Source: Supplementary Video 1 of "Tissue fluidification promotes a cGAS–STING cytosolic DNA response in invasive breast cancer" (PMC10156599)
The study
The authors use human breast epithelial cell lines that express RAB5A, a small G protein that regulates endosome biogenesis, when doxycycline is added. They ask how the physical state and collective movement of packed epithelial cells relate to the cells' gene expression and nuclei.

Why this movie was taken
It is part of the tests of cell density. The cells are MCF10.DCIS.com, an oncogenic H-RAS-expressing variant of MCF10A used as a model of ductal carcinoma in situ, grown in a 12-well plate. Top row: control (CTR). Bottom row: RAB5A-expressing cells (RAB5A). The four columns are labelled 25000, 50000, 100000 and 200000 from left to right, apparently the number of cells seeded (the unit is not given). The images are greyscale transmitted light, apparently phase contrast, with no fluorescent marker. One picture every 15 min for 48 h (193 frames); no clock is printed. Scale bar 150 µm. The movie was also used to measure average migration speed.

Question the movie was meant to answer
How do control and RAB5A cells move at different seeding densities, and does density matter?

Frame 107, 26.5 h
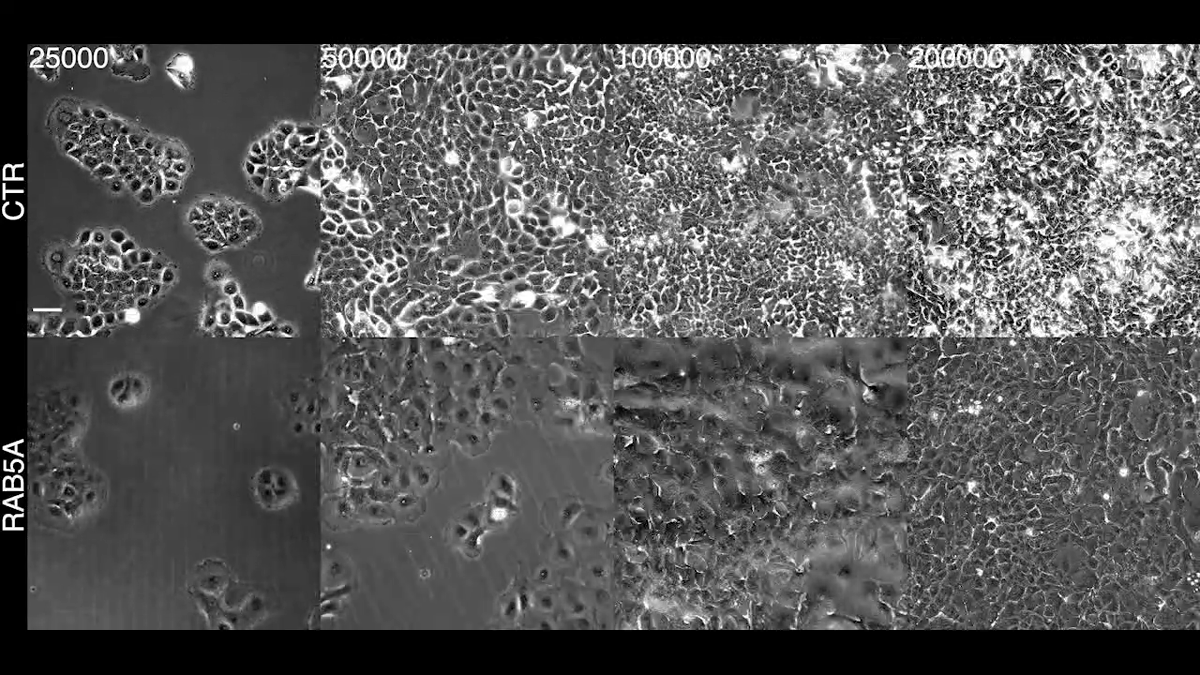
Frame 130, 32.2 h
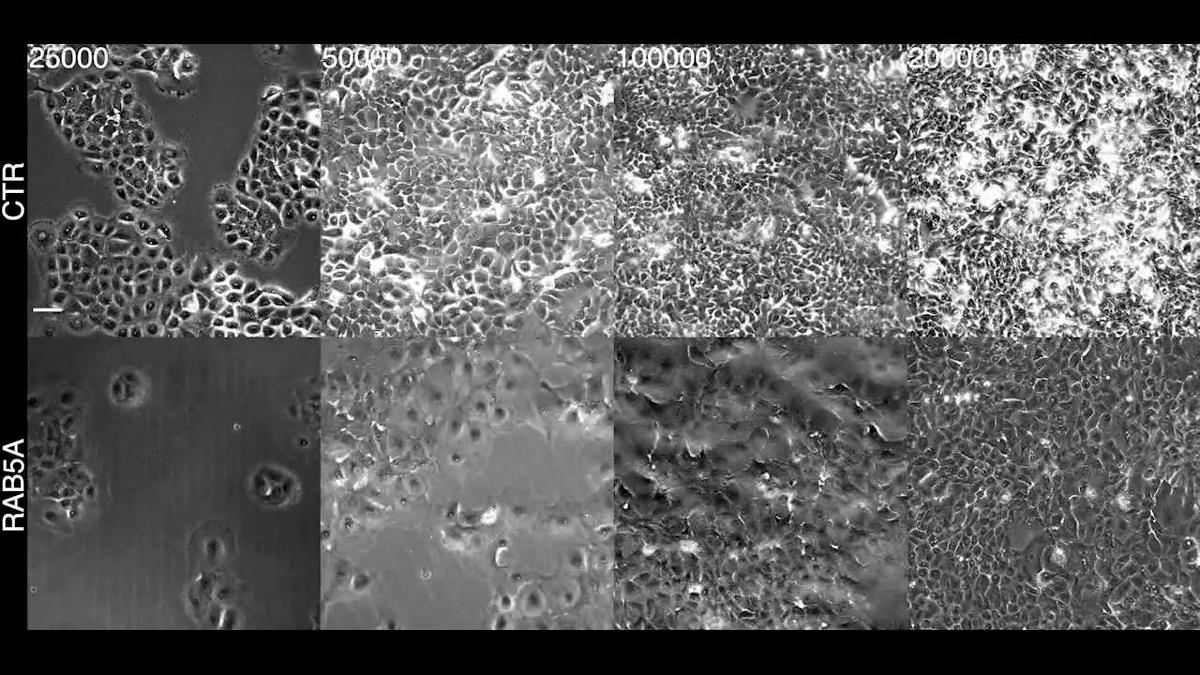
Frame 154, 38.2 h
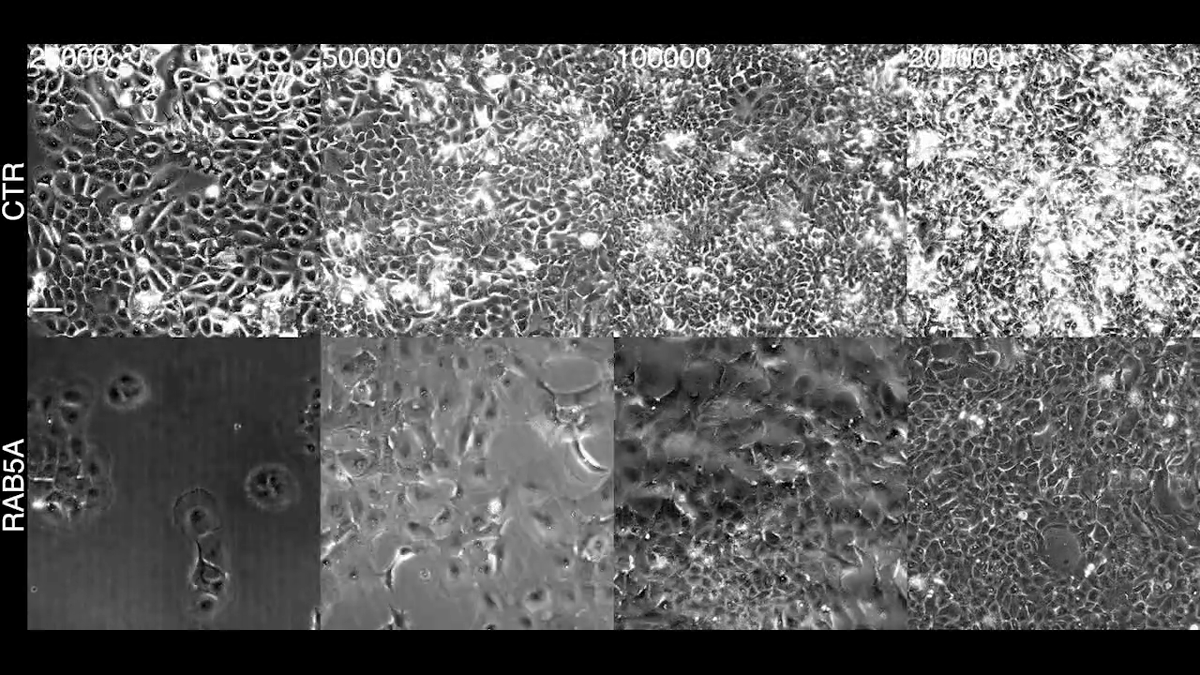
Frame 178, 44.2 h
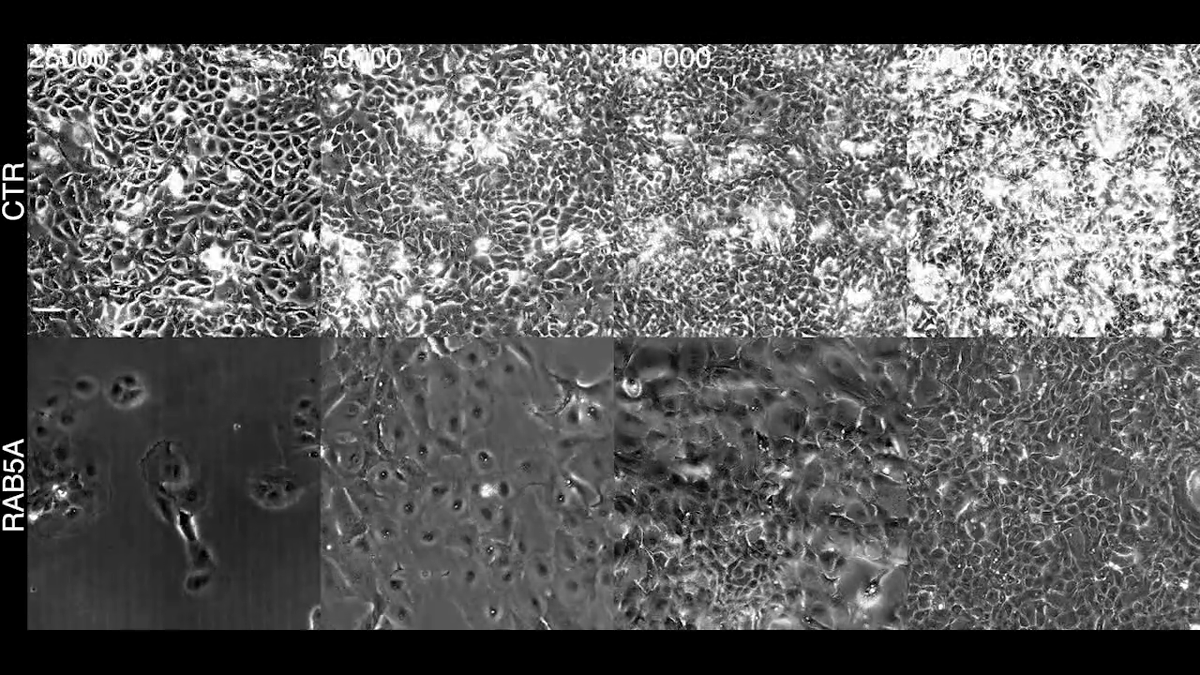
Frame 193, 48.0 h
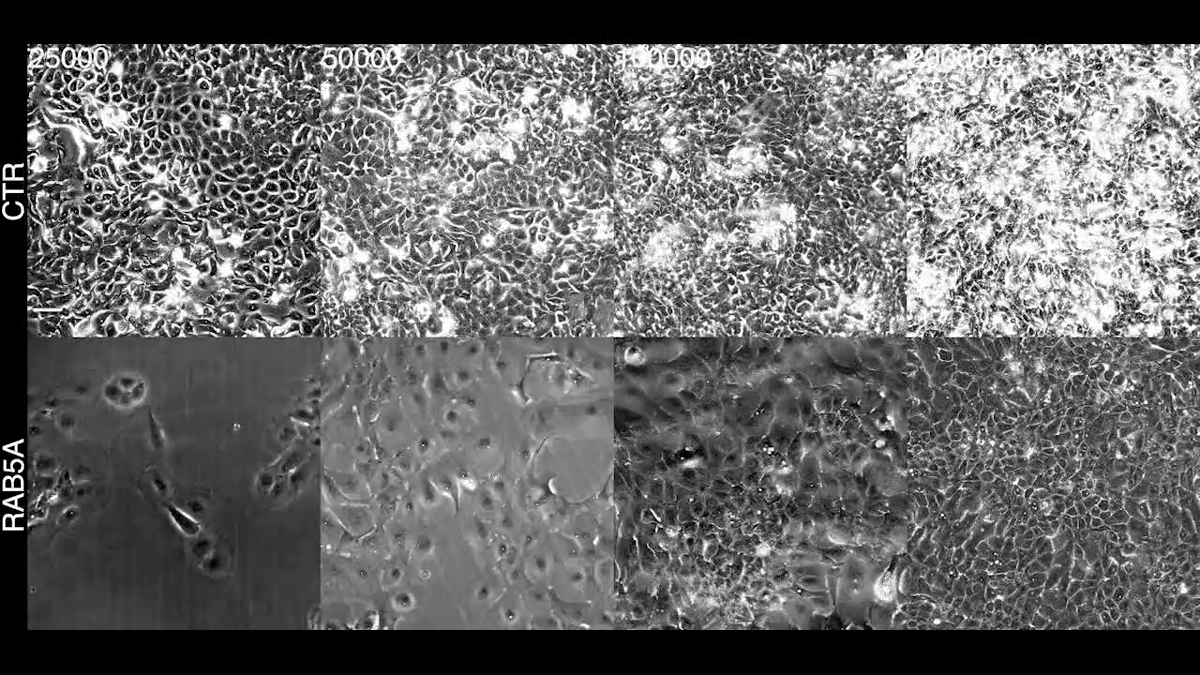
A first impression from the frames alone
A smooth round hole opens near the late-closing region and stops growing. The sheet had just narrowed its last corner pocket when a bright crescent appears near 45 h. It becomes a round hole several cells wide by 46.5 h that is still open at 48 h. Rapid early opening followed by a stall resembles tissue dewetting or a self-limited transcellular tunnel more than cell death. It raises the possibility that RAB5A-driven spreading thins cells past a stable limit, with the new seam as the weak site.

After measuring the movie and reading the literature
A hole tears open in an overstretched sheet
In one thin, sparsely seeded sheet of RAB5A-expressing breast cells, a round hole opens at a border between cells where the sheet had recently closed, bares the dish as a neighbouring cell pulls back over about 1.5 hours, and then nearly stops growing.

What could not be tested comes first. There is no junction, membrane or force label, and no control sheet as thin as this one, so the mechanism is inferred and the role of RAB5A is open. The claim rests on one hole in one field; of five candidate openings scratch-tested in that field, only this one was shown to go from covered to bare.

In the sparse RAB5A culture seeded at 50000, cells spread until they are wide and thin, and by about 40 h have nearly covered the dish. Late in the movie a hole opens. It is real. The dish carries fine scratches that are visible where it is empty. They are masked once cells cover the spot (correlation 0.16) and return inside the hole (0.78, the best of 36 tiles), staying at 0.62-0.86 for the last seven frames. The test is imperfect, since one tile elsewhere gives 0.67 on smooth ground of uncertain state. Still, a vacuole, dome or ruffle is unlikely.

The event has three stages. A bright seam lengthens along a border between a broad thin cell and a bright contracted cell or pair. A small ring appears at 45.0 h and its radius rises almost steadily from 11 px at 45.25 h to 35 px at 46.5 h. Growth then slows sharply, to 34-39 px until the end, while the bright rim dims. The panel edge clips the right side, so the stall is less certain than the growth.

The thin cell's nucleus moves 31 px with the retreating rim in 1.5 h and a further 11 px after the stall, so that cell pulled back rather than died. The most economical reading is that a weak border contact failed, the neighbour recoiled, and recoil stopped when tension was spent. A tunnel through one cell, or pulling by the contracted cell at the starting point, remains possible.

The hole lies in ground that was still bare at frames 140-146. This fits a weak new seam, but 13-23% of the panel was similarly open at frames 140 and 112, so chance is not excluded. Four other arcs that looked like further openings did not pass the test; one edged a gap that had not closed. A control retraction did not test as bare dish either. Sampled frames of three dense-sheet movies show no reopening.

The paper uses this movie only for mean speed at 8-40 h and mentions no holes. Holes that open and then stabilise are known in smooth-muscle sheets, the nearest result; hole or gap opening is known in epithelial models and endothelium. This is a new example of a known behaviour. A density-matched control with a junction marker would decide whether RAB5A matters.

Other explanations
1. Hole through one cell (transcellular tunnel), about 12%. For: round, smooth, self-limiting; no membrane label to exclude it. Against: starts at a border, reaches about the area of a spread cell, several cells at the rim. A tunnel near a cell edge that broke its margin is possible at 15-min sampling.
2. Dying or detaching cell, about 12%. For: a bright contracted cell or pair sits at the starting point at frames 178-183, so the first reader's refuter is partly met. Against: dark nuclei remain beside the rim to frame 193 and no cell is seen floating off. It may have pulled the border open.
3. Ruffle, giant vacuole or dome, under 5%. For: RAB5A is known to promote ruffling (established knowledge, not tested here), and the arcs at frames 171-176 may be ruffles. Against: scratches return and stay for seven frames.
4. RAB5A thins cells past a stability limit: cannot tell. One proven hole in one RAB5A field; controls become denser and thicker. A control-25000 cell retracts over an apparent smooth patch at frames 179-193, but local texture fell only from about 10 to 6.3, against about 1 when bare: neither shown nor excluded.
5. Weak new seam: one of one proven hole lies in recently closed ground, but that ground was not rare. Smooth, mostly bare area was 12.7% of the panel at frame 140 and 23% at frame 112, so a chance hit is roughly 1 in 8 to 1 in 4 by area.

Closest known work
Nearest: PMC10008632 (opened): contractile smooth-muscle sheets open spontaneous holes; cells spanning them tear off, tension is released and hole width stabilises. Same: opening then arrest. Differs: dense multilayer muscle that goes on to form clusters. What is left as new is only the setting: a sparse, over-spread RAB5A breast epithelial sheet, in recently closed ground.
PMC13469578 (opened): model of spontaneous holes in epithelial sheets with local strain; holes close or persist; cites MDCK holes on soft gels (PMC7614076, not available). Differs: collective flow at low friction; no RAB5A.
PMC6497229 (opened): spontaneous gaps in endothelial sheets at vertices and borders. Differs: endothelium; radial cell forces increase gap size and lifetime in a model.
PMC5490010 (opened): transcellular tunnels of about 10 um radius, limited by an actomyosin cable. Differs: within one toxin-treated endothelial cell.
PMC12442610 (opened): RAB5A MCF10.DCIS.com spheroids spread with a stiff edge cable. Same cells, opposite process; no hole in the passages read.

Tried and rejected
Dewetting fits: about six growth points, a clipped edge and 15-min steps cannot separate models. Automatic segmentation misses the earliest rings and underestimates the rim, so radius came from the rim edge. Scratch test of four other RAB5A candidates: none shows covered-then-bare ground; my earlier reading of them as repeated openings is withdrawn. Control-25000 opening: did not reach bare values. RAB5A 100000 lower right: retracting bright cell, no clear hole. Control 50000 lens: a rounding cell. RAB5A against control rate: not measured, since density and thickness differ too much.

